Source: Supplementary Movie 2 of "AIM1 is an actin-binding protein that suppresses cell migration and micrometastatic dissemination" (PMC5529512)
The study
The authors investigate AIM1 (absent in melanoma 1), a protein of previously unknown function whose gene lies in a region of chromosome 6q often deleted in prostate cancer. They lower its level with shRNA in cultured human prostate cells and examine the actin cytoskeleton, cell mechanics and cell behaviour.

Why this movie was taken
It is one of a pair of scratch-wound assays. This one shows RWPE-1 cells (non-malignant, HPV-immortalised human prostate epithelial cells) expressing shRNA against AIM1; the companion movie shows RWPE-1 cells with a control shRNA. Cells were grown to a monolayer and serum starved, a strip was scratched away, and fresh full growth medium was added. Single panel, greyscale transmitted-light live-cell microscopy at ×20; no fluorescent marker is shown. Images were taken every 10 min for 24 h; the clock printed at top right gives the acquisition time (h:min:s). The red line at the bottom appears to be a scale bar; its length is not legible here (the related figure panel uses 100 µm bars).

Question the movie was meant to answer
How do AIM1-depleted cells at the edges of a scratch behave over 24 h, and does the width of the cell-free gap change?

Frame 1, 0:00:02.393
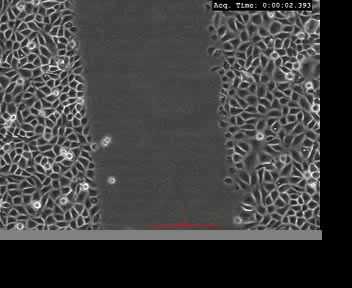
These RWPE-1 prostate epithelial cells form a cohesive sheet in which each cell is held by cadherin junctions to its neighbours and by integrin adhesions to the dish, with the actin cytoskeleton linking the two. In other epithelia, scratching such a sheet frees one side of the border cells from contact. Those cells polarise toward the space, push out Arp2/3-driven lamellipodia, grip the substrate and pull on followers through their junctions. Growth factors in the fresh medium should promote this motility and, later, division. With AIM1 depleted, the assay asks whether altered actin control changes how the margins advance; only comparison with the control-shRNA movie can assign an effect to AIM1.

At this moment the sheet is freshly wounded and has not visibly responded. Tightly packed polygonal cells, outlined by phase contrast, face each other across bare substrate roughly a dozen or more cell diameters wide. The border cells show no broad lamellipodia; many are small or rounded, especially along the more ragged right margin, probably because the scratch tore their contacts. A few round, refractile cells lie in the gap, probably loosened by the scratch, while similar ones on the sheet could be mitotic, dying or poorly attached.

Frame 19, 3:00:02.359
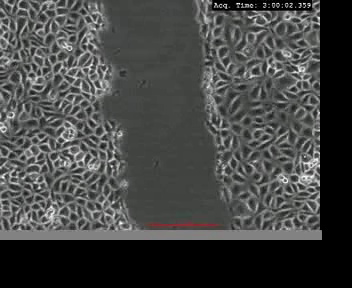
The wounded sheets have begun closing the gap by collective migration: both margins advance and the bare strip has lost nearly a third of its width. The cells show no long lag. About a tenth of the width has gone by 1 h, the second hour is the fastest, and the third resembles the first, so border cells torn by the scratch probably re-adhere and start to spread within the first half hour. The early rightward jump of both margins and the loose cells together is a field shift, not migration.

The followers keep pace and no cell breaks away, so junctions probably still transmit pull. On the right, the small rounded border cells have been replaced by a smoother, phase-bright rim of elongated cells, suggesting thickened or ruffling edges; an actin cable is possible but unseen. Cells behind this rim look larger and flatter, as if stretched into the freed area, and the far right sheet thins out by about a sixth. The left margin now bulges unevenly, so its cells advance at different rates. It takes in one loose cell by about 1 h and is reaching the second. Three hours is too short for division to contribute much, so spreading and crawling probably dominate.

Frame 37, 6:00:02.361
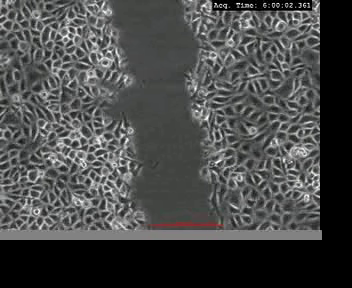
Both margins keep closing the gap as connected sheets, removing roughly another quarter of the width present at 3 h without an obvious pause, though at little more than half the pace of the first 3 h. Debris in the gap stays put while the cells approach, so this is migration rather than drift.

The advance is becoming less even. The right margin's smooth rim has broken into lobes of phase-bright, ruffled-looking border cells, which argues against one continuous actin cable setting the pace and fits local groups pulling by lamellipodia. On the left, a notch lags while the cells beside it push ahead, perhaps because fewer border cells there have polarised. Behind the right lobes many cells lie elongated toward the gap, and patches deep in the left sheet look broader and flatter. Cells eight to ten rows back drift toward the wound about as fast as the margins advance, so followers probably crawl as well as being pulled. Scattered round cells could be mitotic, but no clear division can be followed.

The left front also takes in the remaining loose cell, while the one it met earlier stays round at its edge, so neither has clearly spread.

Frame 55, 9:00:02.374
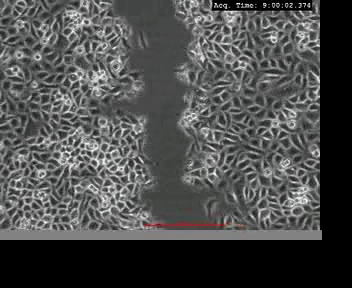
Both sheets keep crawling into the gap at roughly the pace of the previous interval. They remove about another third of the remaining width and pass debris that stays fixed, while followers keep up. The tips of the foremost lobes are now only two to three cell diameters apart.

Local groups still set the pace. The left notch narrows rather than fills: elongated cells reach along its sides and across its mouth, possibly drawn on by faster neighbours, while its floor stays thinly covered. The lower right margin barely moves, and its border cells look thin and sparse, so cell supply or adhesion may be limiting there. A slender cell near the upper left lies slightly ahead of its sheet; it may have detached, or remain joined through a lamella too thin to resolve.

Small phase-bright cells cluster at a right-hand lobe tip and within the left sheet, perhaps from crowding, rounding or poor attachment. Paired round cells in both sheets suggest some division, but crawling probably still accounts for most of the closure.

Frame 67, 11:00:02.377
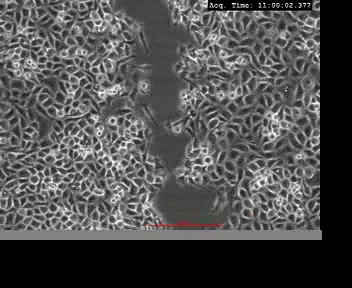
The two margins are now close to meeting at their leading lobes, while the space between lobes lags, so the gap is being divided into pockets. About a third of the remaining bare area has gone since 9 h. At two points, opposing cells lie within about one cell diameter, but a new junction cannot be resolved. At the lower right, the margin has hardly advanced, and the pocket there shrinks mainly from the left.

The left front looks looser: slender or rounded border cells are partly separated by thin or bare areas, perhaps because followers cannot keep up or junctions are weaker locally. The slender upper cell is being caught by its sheet. Cells at the left notch bridge its mouth and leave a cell-poor patch behind them.

A second dark patch, deeper in the left sheet, persists among elongated cells and has moved more than a cell diameter toward the wound with its neighbours. It could be a stretched opening or a very flat cell, and would fit tension reaching far back.

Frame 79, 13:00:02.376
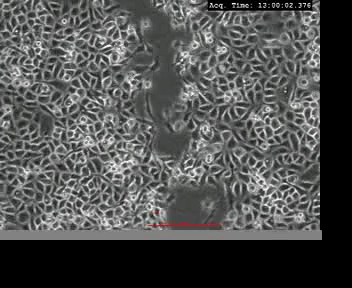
The two sheets have joined at the lower of the two near-contact points, turning the wound into an upper channel and a lower pocket that still runs out of view. Thin contacts appear by 11:30, the lobes clearly touch by 12 h, and by 13 h a continuous bridge several cells thick spans the gap. It does not reopen, so the opposing cells have probably formed stable cadherin junctions, although phase contrast cannot show them. In other epithelia such contact shuts down lamellipodia locally. A slender cell now lines the curved upper rim of the bridge, which would fit tension along that edge.

The upper near-contact has not fused, though the channel narrows, mostly as the left front advances. That front remains loose, with thin cells arching across bare or very flat areas. The lower pocket also shrinks mainly from the left, while a pale, loosely attached-looking cell projects into it from the sparse right margin.

Cells have now filled much of the cell-poor patch behind the left notch, whereas the deeper dark patch persists.

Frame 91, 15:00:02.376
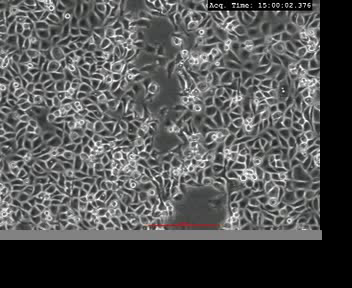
The cells are now closing the upper channel by joining across it at intervals, not along its whole length. At its upper end, opposing cells meet by about 14 h and the connection persists. Just above the older bridge, lobes from both sides nearly pinch off a small pocket, though their junction cannot be resolved, and slender cells partly cross further up. Roughly a third of the bare area has gone since 13 h, mostly here, as expected where cells need cross only a few cell widths.

The lower pocket loses only about a tenth to a fifth of its area, still mainly from the left. Its right border has become straight, lined by cells stretched along the edge, and the pale cell has been drawn back to or flattened against that side. These cells probably bear tension along the edge and protrude little; an actin cable remains a guess.

The deep left patch has narrowed but is still distinct. It has stopped moving toward the wound since the fronts began to join, which fits less forward pull on that part of the sheet, although a very flat cell remains possible.

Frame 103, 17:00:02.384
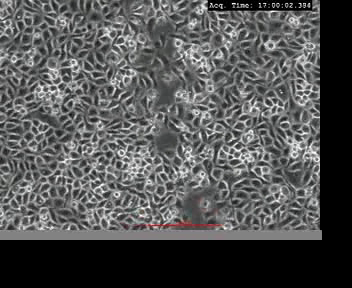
The long-stalled right margin of the lower pocket now moves, and this is the largest change since 15 h: the pocket loses roughly two-thirds to four-fifths of its area, most of it after 16 h. Its taut, straight border gives way after 15:30 and cells enter from that side, with a rounded bright cell now inside. Tension there has perhaps fallen enough to permit protrusion.

Cells have also bridged the upper channel at another level, splitting it into small openings, so about two-thirds to three-quarters of all remaining bare area has gone. Slender cells cross diagonally by 16 h and others then fill in beside them, probably using the first crossers as a base, although junctions remain unresolved. In contrast, the small pocket above the older bridge has become rounder but only slightly smaller, so any contractile rim is not closing it quickly.

Right-sheet cells look smaller and more tightly packed, fitting eased stretch, division or both. The deep left patch persists as an elongated strip, so easing of pull has not yet closed it.

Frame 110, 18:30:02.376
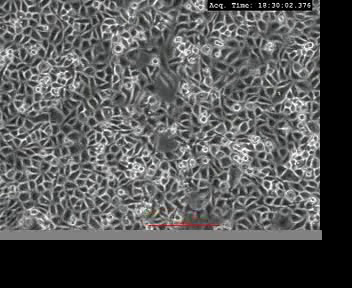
The sheets finish most of the lower pocket now that cells enter from both sides. By 17:30 only a dark strip remains between them, by 18:00 a remnant near the edge of view, and by 18:30 only a pale, thinly covered patch is obvious. The bright round cell inside has disappeared from view; it probably spread and helped cover the substrate, but cannot be followed through that change. This supports the idea that poor protrusion, rather than lack of cells, had stalled the right margin.

Cells narrow the upper channel more slowly. Elongated cells fill its top, and from 17:30 others fan diagonally into the opening below, consistent with crawling rather than an even, ring-like contraction. The isolated pocket above the older bridge, slow until now, shrinks to about half its area, mostly after 17:30, so its border cells have begun to advance.

Round pairs in the right sheet fit division, but none is clearly followed. The deep left patch persists, now shorter and slightly nearer the wound.

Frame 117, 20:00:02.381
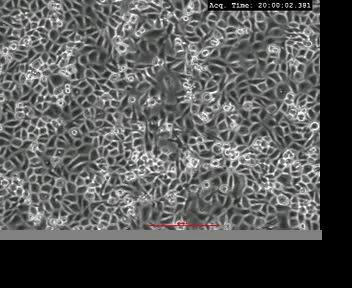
The joined sheets are covering the last openings with very thin, spread cells, so little unmistakably bare substrate remains. In the isolated pocket above the older bridge, long curved cells sweep in from the right by 19:00. By 20:00 only a small pale patch remains, so its border cells can protrude and adhere after all. One-sided entry again favours crawling over an even contractile ring.

In the upper channel, faint elongated outlines now occupy the main opening. They are probably flattened cells, though phase contrast barely separates these from bare dish. The pale patch in the lower pocket shows a rounded inner outline at 19:00, perhaps the nucleus of one broad cell. By 20:00 ordinary-looking cells occupy much of the site, but long cells still fan beside a thin area.

The deep left patch is smaller but still distinct, and a second thin patch with elongated cells around it has opened nearer the wound, so the sheet is still being pulled unevenly. A tight pair of round cells in the left sheet fits recent division, but its origin is unseen.

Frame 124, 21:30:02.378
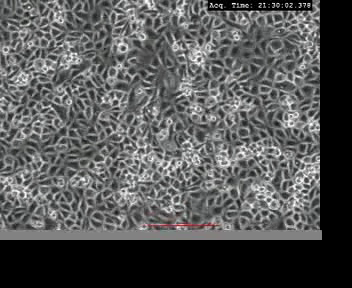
The cells have essentially completed the cover, and the system is now shifting from crawling into space to rearranging within a joined sheet. In the upper channel, elongated cells pack into the part above the broad pale cell, leaving a smaller dark, thinly covered area beside them. The pale cell keeps its place and its oval inner outline, probably a nucleus, throughout. That supports one very flat cell covering substrate there rather than bare dish.

Around the former lower pocket, long cells that fanned beside a thin area at 20:00 give way to shorter, more polygonal ones by 21:30, with only a faint thin patch left. They have probably relaxed as tension fell and neighbours crowded in. The deep left patch, still dark at 21:00, is crossed by narrow cells and no longer stands out by 21:30, which fits a stretched area refilling once pull eased. Bright, compact cells form larger clusters farther right, fitting crowding, rounding or division. A bright round cell in the upper left sheet persists throughout, which is long for normal mitosis; delayed division, poor attachment or death is possible.

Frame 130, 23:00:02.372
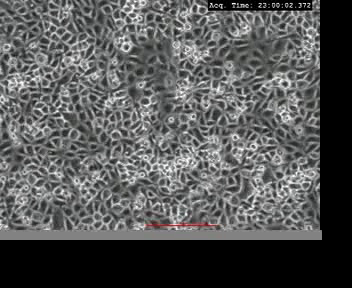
The sheet stays closed but has not gone quiet: its cells keep exchanging space as local crowding and stretch even out. In the former upper channel, the dark, thinly covered area develops faint polygonal outlines, first near its margins and more widely by 23:00, so spread cells probably occupy most of it. The pale cell beside it keeps its oval inner outline but looks more confined, as if neighbours are pressing in. The thin patch at the former lower pocket is no longer distinct.

Far from the wound, the right sheet's clusters of bright, compact cells largely disperse. Nearby, a dark patch widens by 22:30, with elongated cells converging on it, then narrows. This fits cells pulling unevenly on a connected sheet, opening a gap or flattening one cell; phase contrast cannot decide.

The long-lived bright round cell still has not divided or flattened, making normal mitosis less likely. Small round cells elsewhere could be dividing, but none is followed through division.

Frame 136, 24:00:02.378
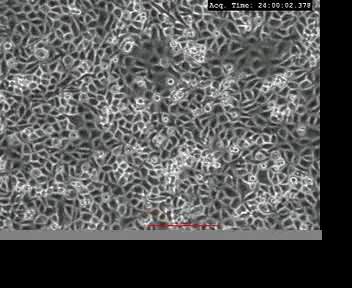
The cells end the recording as one continuous sheet, with no unmistakable gap left, but spreading and tension have not evened out. In the former upper channel, low-contrast polygonal cells still cover the substrate, so these late arrivals remain flatter than their crowded neighbours. The pale cell there is no longer distinct. By 23:30 a small, bright round cell occupies its site and is still round at 24:00. The flat cell may have rounded for mitosis or loosened, or another cell may have moved over it.

The right sheet keeps a broad area of similarly flat cells, and farther down elongated cells still converge on narrow dark streaks, fitting uneven pulling between connected cells. Compact bright clusters persist beside these areas, and no division can be followed.

Closure therefore proceeds through cohesive crawling, bridging and filling of pockets in these AIM1-depleted cells. In the control-shRNA movie the gap narrows by only about a seventh in 23.5 h and never forms a bridge, so AIM1 loss probably speeds closure, though that field began with a wider wound and denser cells.

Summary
RWPE-1 cells move as connected sheets: border cells crawl onto bare substrate, and followers keep up, probably pulled through cadherin junctions and also crawling themselves, since cells eight to ten rows back drift toward the wound about as fast as the margins. Both AIM1-depleted margins advanced from the first half hour and were fastest in the first 3 h, when the gap lost nearly a third of its width; by 9 h only about a third remained. From 6 h the fronts broke into lobes, so local groups set the pace. Opposing lobes joined at 11:30–12 h, and by 13 h a lasting bridge split the gap. Further bridges formed at 14–17 h, and cells filled the pockets between them mainly by uneven, one-sided crawling. The stalled lower right margin moved only after 15:30, and its pocket was mostly filled by 17:30. By 20 h little clearly bare substrate remained, and by 21:30 cover was essentially complete. The sheet then kept rearranging until 24 h, with flat and crowded areas side by side. A rough count of cells in view rose by more than half while mean density ended only about a tenth lower, so cells arriving from beyond the view, and perhaps division, supplied the cover, more than stretching. No division could be followed at the 30 min steps shown in the file.

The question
Cells at both edges migrate collectively and the gap closes: about one-third of its starting width at 9 h, pockets at 15 h, almost covered at 20 h, continuous at 24 h. Cells stay largely cohesive, although the left front loosens around 11–13 h. The final cover is less certain, because very flat cells and bare dish look alike in phase contrast. In the control-shRNA movie, the gap loses about 5% in the first 1.5 h, then stays nearly still until about 11 h, and has lost only about a seventh by 23.5 h. The sustained advance is therefore what differs most. This fits a report that AIM1 binds β-actin and that its depletion raises traction and migration (summarised in PMC6320856). It is one field of each, however, and the control began with a gap nearly a third wider and with denser cells, so replicates and confirmed knockdown are needed. These movies do not show the actin mechanism.

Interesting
First, the lower right margin stalled from about 9 h, became straight and taut by 15 h, then gave way after 15:30, and the pocket filled quickly. Edge tension may have suppressed protrusion, or adhesion there may have been poor. In other epithelia, crawling dominates at convex edges and purse-string movement at concave ones (PMC12527913). The stall and release are clear; the cause is a guess. Live actin and myosin reporters, with laser cuts along the edge, would test it.

Second, dark, thinly covered patches appeared far behind the margins and in the right sheet after closure. The deep left patch lasted from about 7 h to 21 h, travelled with its sheet until the fronts neared contact, then stayed put and finally closed. They may reflect uneven pulling on weak junctions, or very flat cells. I am fairly sure they are real. Membrane and E-cadherin labels with traction force microscopy would distinguish these.

Third, compact bright clusters and a round cell that stayed bright for at least 4 h suggest crowding, poor attachment or delayed mitosis. Confidence is low. A histone reporter and a death dye would separate these, and should be compared with control cells.

